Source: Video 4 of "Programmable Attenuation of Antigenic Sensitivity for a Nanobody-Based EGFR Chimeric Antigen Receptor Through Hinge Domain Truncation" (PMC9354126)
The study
The authors build chimeric antigen receptors (CARs) that recognise human EGFR through camelid single-domain antibodies (sdCARs), put them into human T cells, and test how the T cells behave with target cells carrying different amounts of EGFR.

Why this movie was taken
It is one of a set pairing EGFR-sdCAR-T cells with different tumour lines. Here the targets are Raji lymphoma cells, the paper's EGFR-negative type. Primary T cells from a blood donor were given the sdCAR (sdAb021-BBz in the matching experiment) by lentivirus. Red: nuclear mKate2 in the target cells. Green: GFP marking CAR-expressing T cells. Both are overlaid on transmitted light. Low-density co-culture in one well of a 96-well plate, live-cell imager, single panel, one image every 2 h for 7 days; clock at lower right. Field 1.04 x 0.78 mm; scale bar 400 µm. The exact CAR-T to target ratio is not stated for this movie.

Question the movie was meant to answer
How do the numbers and arrangement of the red target cells and the green CAR-T cells change over 7 days together?

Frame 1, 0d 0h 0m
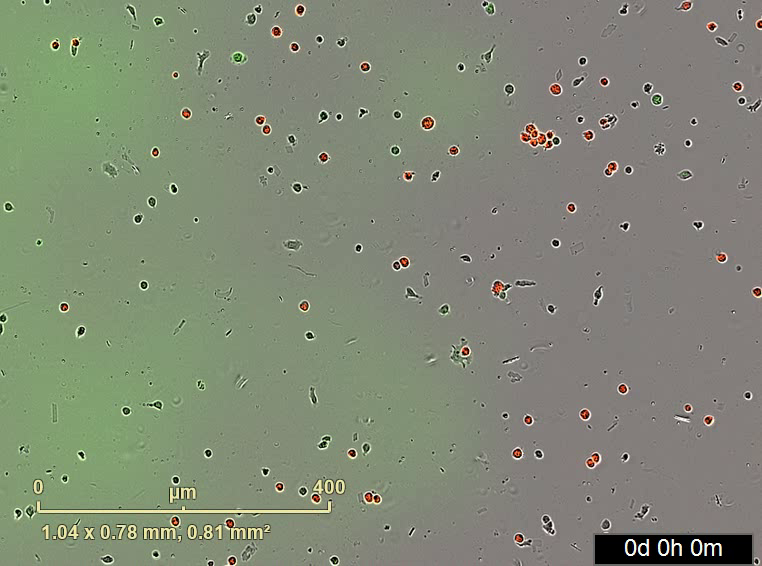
This co-culture tests whether CAR-T cells ignore a tumour that lacks their antigen. The T cells carry a receptor with a camelid anti-EGFR domain outside and, if it is the BBz design, 4-1BB and CD3ζ signalling domains inside. In other work, EGFR clustering such receptors drives T cells to release perforin and granzymes, secrete cytokines and divide. Raji cells, a B-lymphoma line that grows in suspension and tends to clump, are the EGFR-negative targets here, so any killing would have to come from off-target or tonic CAR activity, or from the donor T cells' own receptors reacting to foreign HLA.

At the start both populations are sparse and mostly apart. A few dozen Raji nuclei carry mKate2, largely as single round cells or pairs, with one clump of roughly eight that probably formed before or during plating. Few cells are clearly GFP-positive; the many small unlabelled cells are probably T cells with little or no CAR, along with some dead cells. The broad GFP-channel haze over one side is background, not CAR expression. Some unlabelled or faintly GFP-positive cells are elongated, as crawling T cells often are. A few touch Raji cells, but contact alone does not show recognition, and the T cells have not gathered into activation-like clusters.

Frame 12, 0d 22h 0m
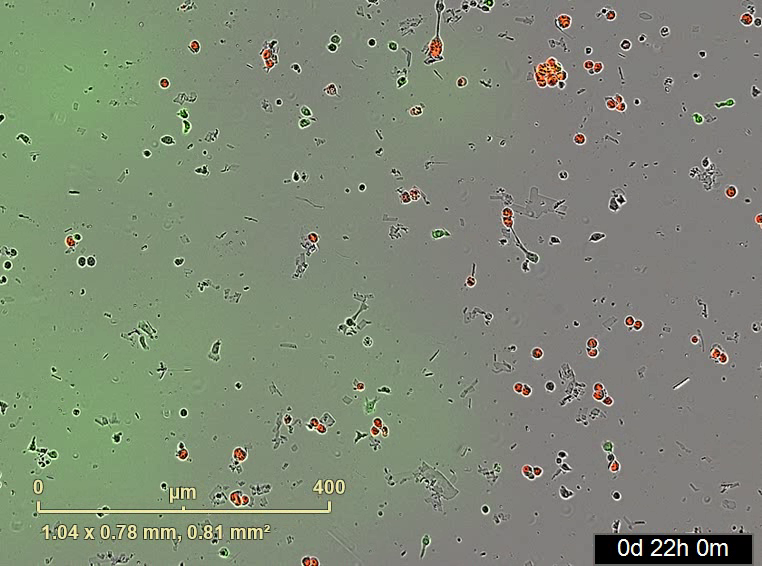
The Raji cells have survived the first day with the CAR-T cells and begun to proliferate, as expected if the receptor finds no EGFR to bind. Several Raji cells that sat alone for hours became touching pairs or triplets in place, which fits division with daughters staying together. The large clump has grown from about eight nuclei to a dozen or more, probably by division plus some recruitment. A few nuclei look dim or ragged, so some cells are dying, but mKate2 loss is not widespread.

The CAR-T cells are still scattered, changing between round and elongated as they crawl, but some have started to divide. One GFP-positive cell is single at 10 h and two touching cells at 12 h, and another that is single at 18 h is a pair by 22 h; neither touches a Raji cell. GFP-positive area roughly triples from 2 to 22 h, though brighter expression could add to that. Another elongated, largely GFP-negative cell stays tethered to a Raji pair by a long process for hours, yet both nuclei stay bright: prolonged contact here does not lead to visible killing. Its identity, T cell or carried-over myeloid cell, is uncertain.

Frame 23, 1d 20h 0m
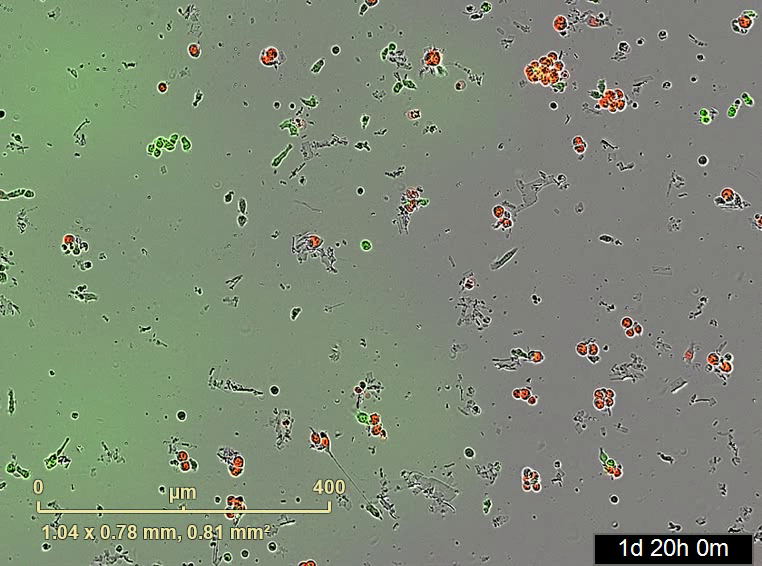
Both populations are now expanding, and the CAR-T cells are dividing without obvious need for a target. Two GFP-positive families grow largely away from Raji cells: one goes from two cells to four or five, the other from about two to six or so, mostly after 1d 6h. Stepwise doublets staying close together favour division over gathering, though some cells may have crawled in. Because these cells are not touching Raji, the likely drive is residual activation and cytokine from manufacture, or tonic CAR signalling; the movie cannot separate these.

Raji cells keep multiplying more unevenly: one long-single cell becomes a pair, and some pairs and triplets gain a nucleus or two. A triplet jumps to six or more nuclei between 1d 12h and 1d 16h as a neighbouring pair, linked to it by a thin process at 1d 14h, leaves its place, so merging contributed. GFP-positive cells border both large clumps without visible mKate2 loss there. A third GFP-positive pair holds a ragged, pale Raji cell from 1d 6h, but that cell was already failing at 1d 0h, before they touched it, so their contact did not start its decline. The tethered elongated cell, joined by another, has let go, leaving its Raji partners bright.

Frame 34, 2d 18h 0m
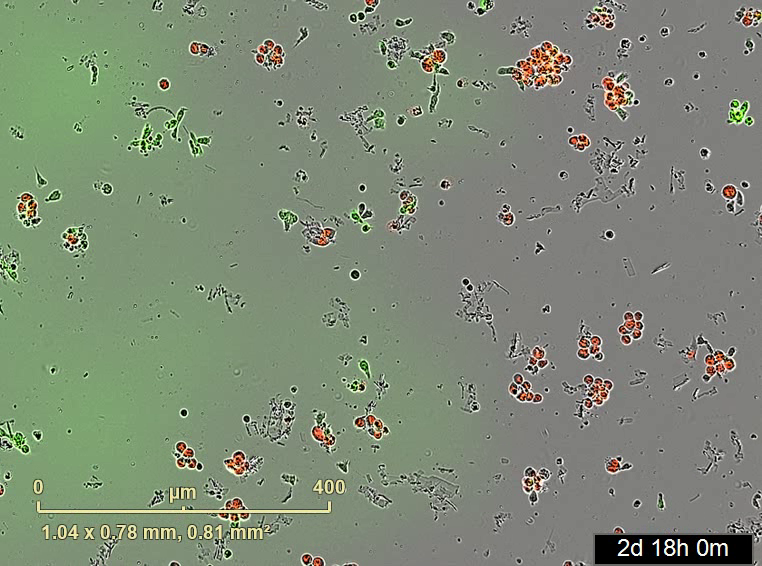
The Raji cells are growing steadily as clones, so the CAR-T cells still exert no visible population-wide control. One isolated triplet steps through four and about five nuclei to seven or so in place, which fits asynchronous division with daughters adhering. Another small focus becomes about six, mostly after 2d 10h, and the largest clump widens although elongated T cells press against it. The new Raji group near the field edge drifted in, so it is not local growth.

Losses remain local. One triplet dwindles to one or two small cells with unlabelled cells nearby; death or detachment could explain this, and CAR-specific killing cannot be inferred. By contrast, one or two Raji cells are held by a GFP-positive pair until 2d 8h, and after a GFP-positive cell leaves at 2d 10h a bright mKate2 nucleus remains. Near the largest clump, a pair of Raji nuclei ringed by GFP-positive and unlabelled cells also stays bright.

The CAR-T expansion is levelling off: GFP-positive area across the field rises only about a third more, to a peak near 2d 12h. The two families tighten into clusters until about 2d 8h–2d 10h, then loosen as polarised cells crawl outward, perhaps as their residual activation wanes.

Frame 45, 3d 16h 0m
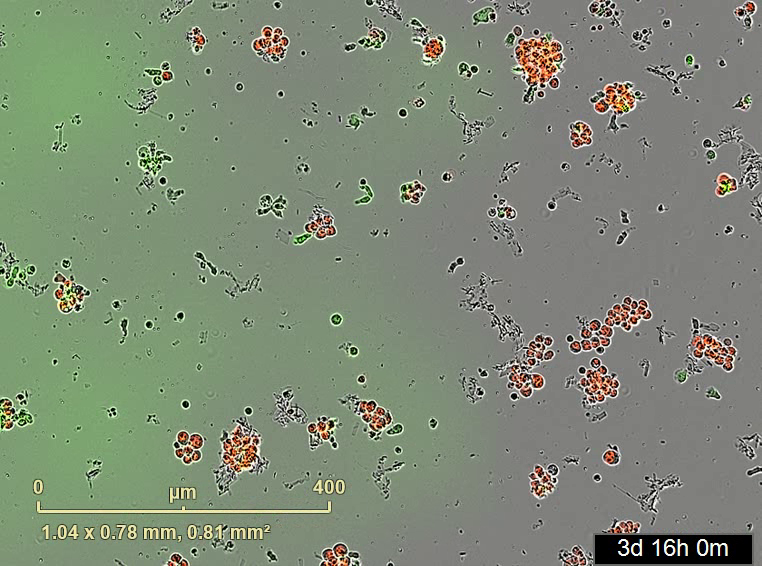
The Raji clones keep enlarging and now begin to fuse, so CAR-T cells still provide no visible control of this EGFR-negative population. The isolated clone of about seven reaches a dozen or so, and its neighbour of about five nearly doubles; by the end their edges meet. A small focus beside the large clumps goes from three or four nuclei to about six. Elsewhere, two clumps that were separate at 3d 4h become one compact mass by 3d 12h, so merging as well as division builds the bigger aggregates.

CAR-T contacts have mixed outcomes. GFP-positive cells reach a large single Raji cell by 3d 2h and remain beside it, yet its mKate2 stays bright and it becomes a small group between 3d 12h and 3d 16h, probably by division. A Raji pair ringed by GFP-positive cells instead shows two nuclei at 3d 6h and one enlarged cell by 3d 14h; loss of one, overlap, or failed division could explain this. Another small focus dims.

The CAR-T families do not expand. The brightest one splits and disperses, leaving fewer bright cells; emigration, lower GFP expression or death could each contribute, consistent with a stimulus running out. The other scatters, then regathers into a compact rosette by 3d 14h.

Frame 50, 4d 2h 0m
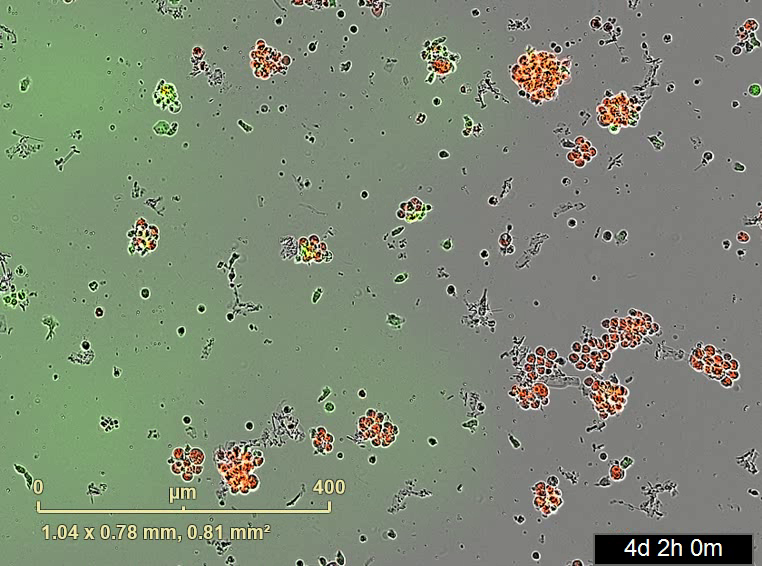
The Raji population is still growing. Peripheral clones add nuclei in place: one of about five reaches roughly nine, and the adjoining clones on the sparser side fill into a nearly continuous band with bright mKate2 throughout. Division plus merging explains this, and adhesion probably rounds the largest clumps into compact masses.

What changes is where some CAR-T cells sit. By 3d 18h, GFP-positive cells cluster around a small Raji focus, while the compact CAR-T rosette nearby is gone from its place, so it probably crawled there. Its target signal is now hard to separate from the overlapping GFP, so local killing is possible. A second possible case sits near the largest clump: GFP-positive and unlabelled cells crowd onto an enlarged Raji cell, and a pale, swollen mKate2-positive cell lies among them at 3d 20h–3d 22h. The enlarged cell itself stays bright. Another Raji focus gains a GFP-positive border but keeps an mKate2 core. Chemokines, adhesion or alloreactive contacts could hold such mixed clusters together; they do not demonstrate EGFR recognition.

A dim Raji cell is joined by an elongated partner until about 4d 0h and still retains mKate2 afterward. Mixed clusters also shift position, and groups lost at the field edges may have drifted out rather than died.

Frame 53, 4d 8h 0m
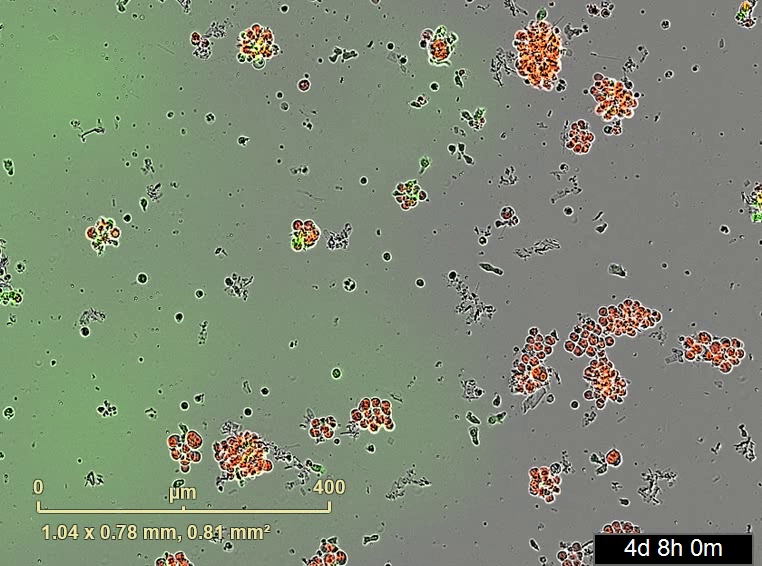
The CAR-T cells are moving onto the Raji clones without visibly clearing them. The GFP-positive group wrapped around a small Raji focus stays compact to 4d 4h and stretches toward the nearest Raji clump by 4d 6h. By 4d 8h it is gone from its place and GFP-positive cells are embedded in that clump, so it probably crawled over, perhaps carrying its targets along. An mKate2-positive nucleus is visible within it at 4d 6h, weakening the suggestion that this focus had been killed, though loss of some cells remains possible.

Other contacts look similarly tolerant: a rounded Raji cell with a GFP-positive neighbour stays bright and ends larger, and several mixed clusters keep mKate2 nuclei. Adhesion or chemokines could drive this gathering without EGFR recognition.

The Raji cells continue to expand modestly. One peripheral clone gains a few nuclei, and two neighbouring clones close their gap into one column. Raji groups appearing at the field edge reflect a small shift of view or drift, not new growth.

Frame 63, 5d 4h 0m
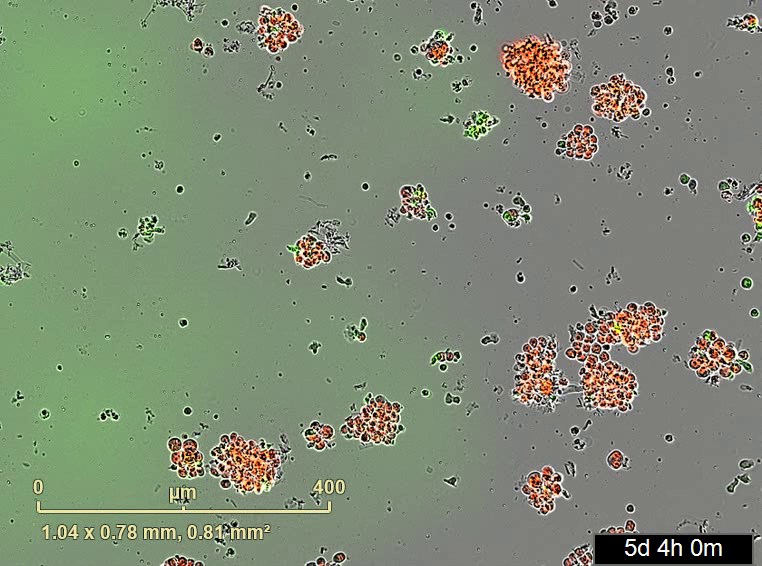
The Raji cells are still out-proliferating any local losses, their clumps covering about a third more area over these 20 h, so the CAR-T cells show no population-wide control. Several established clones gain many nuclei, two of them filling into broad masses, and the largest clump rounds up. GFP-positive cells attach to another clone from about 4d 14h, yet its mKate2 stays bright.

One small, isolated mixed focus is gone from its place by 4d 12h, just as a mixed cluster of similar size appears beside a column near the centre of growth, roughly 500 µm away, and joins it by 4d 14h. No cell group crawls that far in two hours, so if these are the same cells they were swept there rather than killed. A few GFP-positive cells near the old place carry little or no mKate2, so some local loss remains possible. One Raji cell does seem to lyse: a pale, swollen cell bulges from the largest clump by 4d 18h and is a fainter ghost at 4d 22h, without GFP-positive cells around it.

The CAR-T cells also gather away from targets. One loose group scatters around 4d 14h, then tightens into a larger, brighter GFP-positive cluster by 5d 4h without visible mKate2. Regathering, perhaps with some division, could explain it; antigen contact is not evident.

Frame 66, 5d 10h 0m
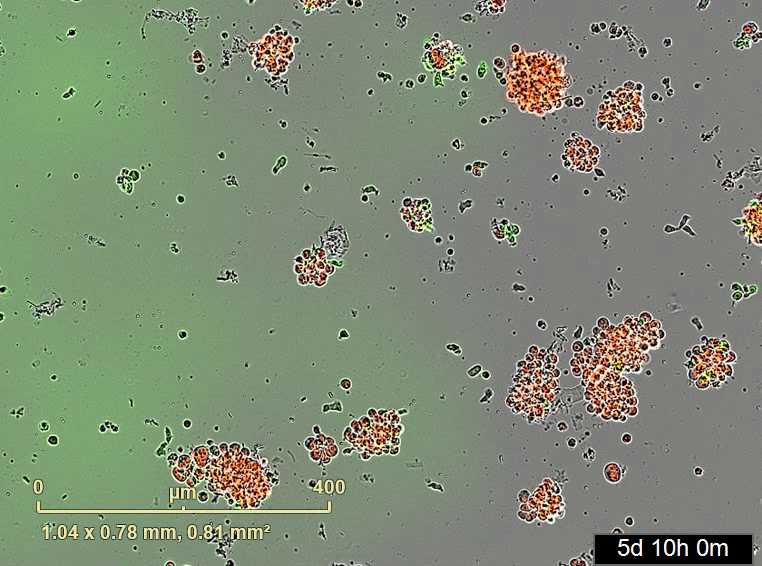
The CAR-T cells are redistributing onto Raji cells, still without visible clearance. The compact GFP-positive cluster that had gathered away from targets is gone from its place by 5d 6h, just as GFP-positive cells appear along one enlarged Raji cell near the largest clump, which other GFP-positive and unlabelled cells had already been ringing. The cluster probably crawled there, roughly 100 µm and easily within a T cell's range. By 5d 10h its cells surround the enlarged Raji cell, with one or two paler cells among them, yet its mKate2 persists. Another clone with GFP-positive cells lodged in it tightens from a loose patch into a rounded mass and stays bright, so that contact is also tolerated.

The Raji aggregates change mainly by merging and compaction: two adjoining clones join by 5d 6h, and the open bay in the central mass narrows as its arms draw together by 5d 8h. Cell–cell adhesion probably drives this; six hours is too short to show much division.

Near one field edge, one or two isolated GFP-positive cells become a group of about three or four. Division or gathering could explain this, so low-level T-cell proliferation may persist without Raji contact.

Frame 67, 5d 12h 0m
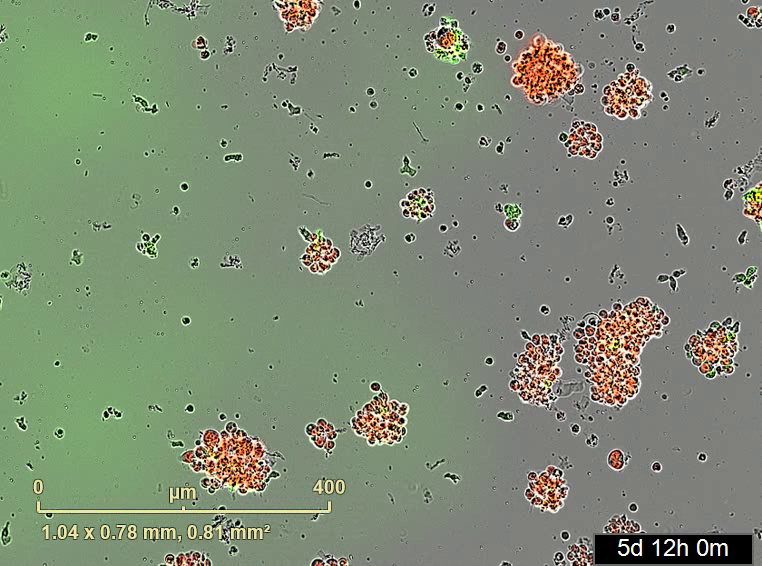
The Raji aggregates are still consolidating, and the CAR-T cells are tightening around some of them without visible clearance. The lobes of the central mass fuse into one broad column, and the large clump at the opposite side draws its satellite cells into a rounder body. Two hours is too short for much division, so adhesion and compaction probably explain both. Clumps newly visible at the field edge follow a small shift of view.

Around the enlarged Raji cell reached earlier, GFP-positive cells are now packed more to one side, yet its mKate2 persists. A looser GFP-positive group nearer the centre contracts into a tight ball, with a dim mKate2-positive cell still attached; whether that cell is dying is unclear. The three or so GFP-positive cells away from Raji become more elongated without a clear gain in number, so their possible proliferation gets no further support here.

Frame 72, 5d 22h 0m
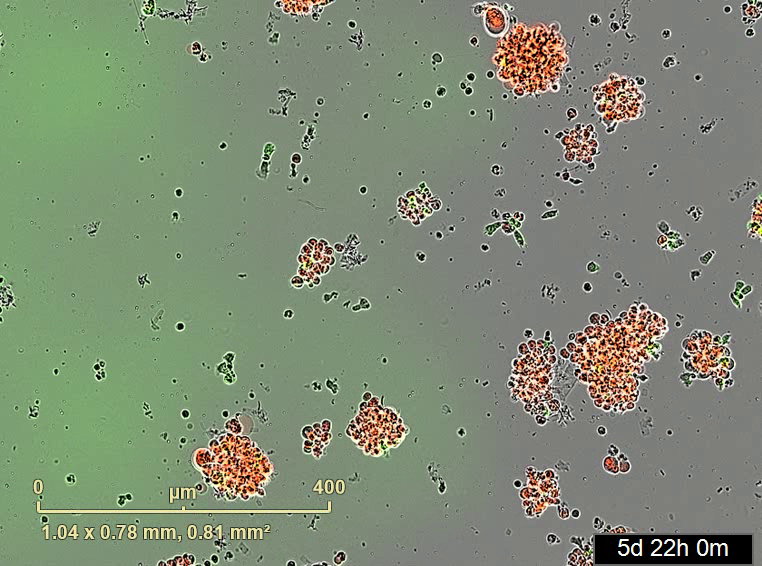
The Raji cells are still growing slowly, and the CAR-T cells meet and leave them without clearing any large aggregate. The central mass and several smaller clumps widen by roughly 15 per cent over ten hours, while others only round up; packing in depth could hide more division. A large single Raji cell in the open gains a smaller, paler neighbour by 5d 18h, through unequal division or arrival.

Some Raji cells do die. By 5d 18h a greatly swollen cell with pale mKate2 spread through it balloons from one large clump, then fades, suggesting lytic death. No GFP-positive cell clearly surrounds it, so killing cannot be assigned. The enlarged Raji cell long wrapped by GFP-positive cells stays bright to 5d 20h, then its whole cluster is gone from its place at 5d 22h as a very large mKate2-positive cell, without visible GFP around it, appears beside the nearby largest clump about 80 µm away. Size, place and timing make this probably the same cell, freed from its T cells.

The tight CAR-T ball loosens into elongated, radiating cells, while another GFP-positive group gathers around a Raji cell, showing that the T cells remain motile.

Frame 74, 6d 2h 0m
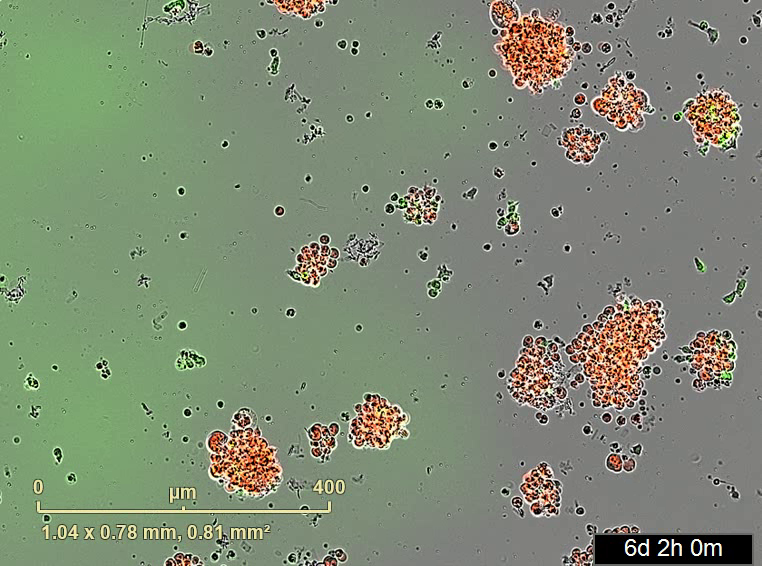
The Raji aggregates persist with bright mKate2, and the CAR-T cells keep changing partners without visibly clearing a clump. The clearest change is a large mixed aggregate that sits at the field edge until 6d 0h, then lies well inside by 6d 2h. It moved about 130 µm while neighbouring clumps barely shifted, so it arrived rather than grew. Loose attachment and medium flow probably explain this; traction from its attached GFP-positive cells may help. A smaller mixed cluster nearby is gone from its place by 6d 0h and may have joined it.

The radiating CAR-T group pulls back into a tighter cluster by 6d 2h with an mKate2-positive cell still attached, so this prolonged contact has not removed it. Three GFP-positive cells away from targets spread until one stands apart, showing motility without division.

Death remains local: the pale swollen cell beside one clump finishes fading. The very large Raji cell that appeared free of its T cells at 5d 22h has docked onto the largest clump and keeps its mKate2.

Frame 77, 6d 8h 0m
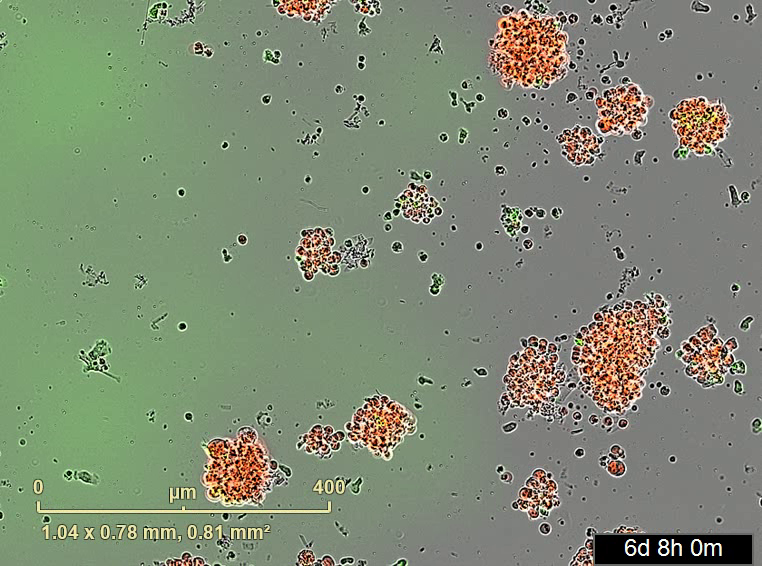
The Raji aggregates still hold together with bright mKate2, so six more hours of mixing with CAR-T cells leave the EGFR-negative population largely intact. The clumps change shape more than size, and any division is hidden in their depth.

One Raji cell does appear to die. At the margin of the largest clump a swollen mKate2-positive cell is pale and ballooned by 6d 4h, then fades to a ghost by 6d 6h, suggesting lysis. It sits where the very large Raji cell docked, so it is probably the one that GFP-positive and unlabelled cells had wrapped until 5d 20h. No GFP-positive cells surround it now. Damage left by those T cells is possible, but lysis some eight hours after they left, in a cell enlarged for days, fits failed division or stress as well. Several smaller clumps also look dimmer, although focus could contribute.

The CAR-T cells keep rearranging. In one mixed aggregate the GFP signal shifts from the rim toward the middle while mKate2 persists; in another, GFP-positive cells thin out and some stand apart at the edge. The radiating group spreads by 6d 4h, then tightens by 6d 8h. A dim round cell now lies just outside it, probably its former Raji partner released.

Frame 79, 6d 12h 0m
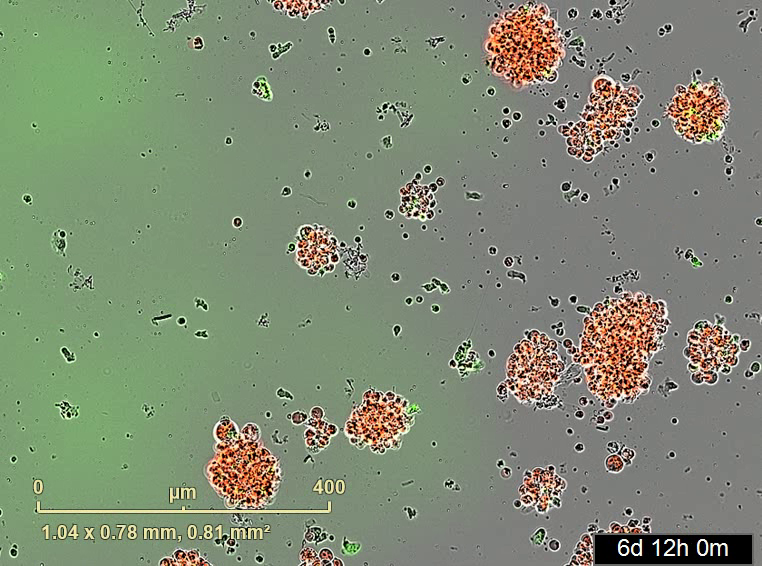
The Raji aggregates are still merging and compacting, with no visible CAR-T clearance. Two neighbouring clones stay separate until 6d 10h and form one elongated mass by 6d 12h, too fast for growth alone, so adhesion probably joined them. The largest mass also smooths and rounds while its mKate2 stays bright.

The CAR-T cells keep trading places. GFP signal inside one clump at 6d 8h is mainly at its outer edge by 6d 12h, and in another it shifts toward the margin; both retain mKate2, so these contacts appear tolerated. The formerly radiating group is a compact GFP-positive body until 6d 10h and is gone from its place by 6d 12h, leaving a few weakly GFP-positive or unlabelled cells. A compact group of similar size now sits about 220 µm away beside the central clumps. Crawling T cells could cover that in two hours but would rarely stay together, so drift may have helped, or the original cells scattered and others gathered.

Two swollen Raji cells bulge from one clump but still carry mKate2; they may be stressed or unusually large, but they have not visibly lysed.

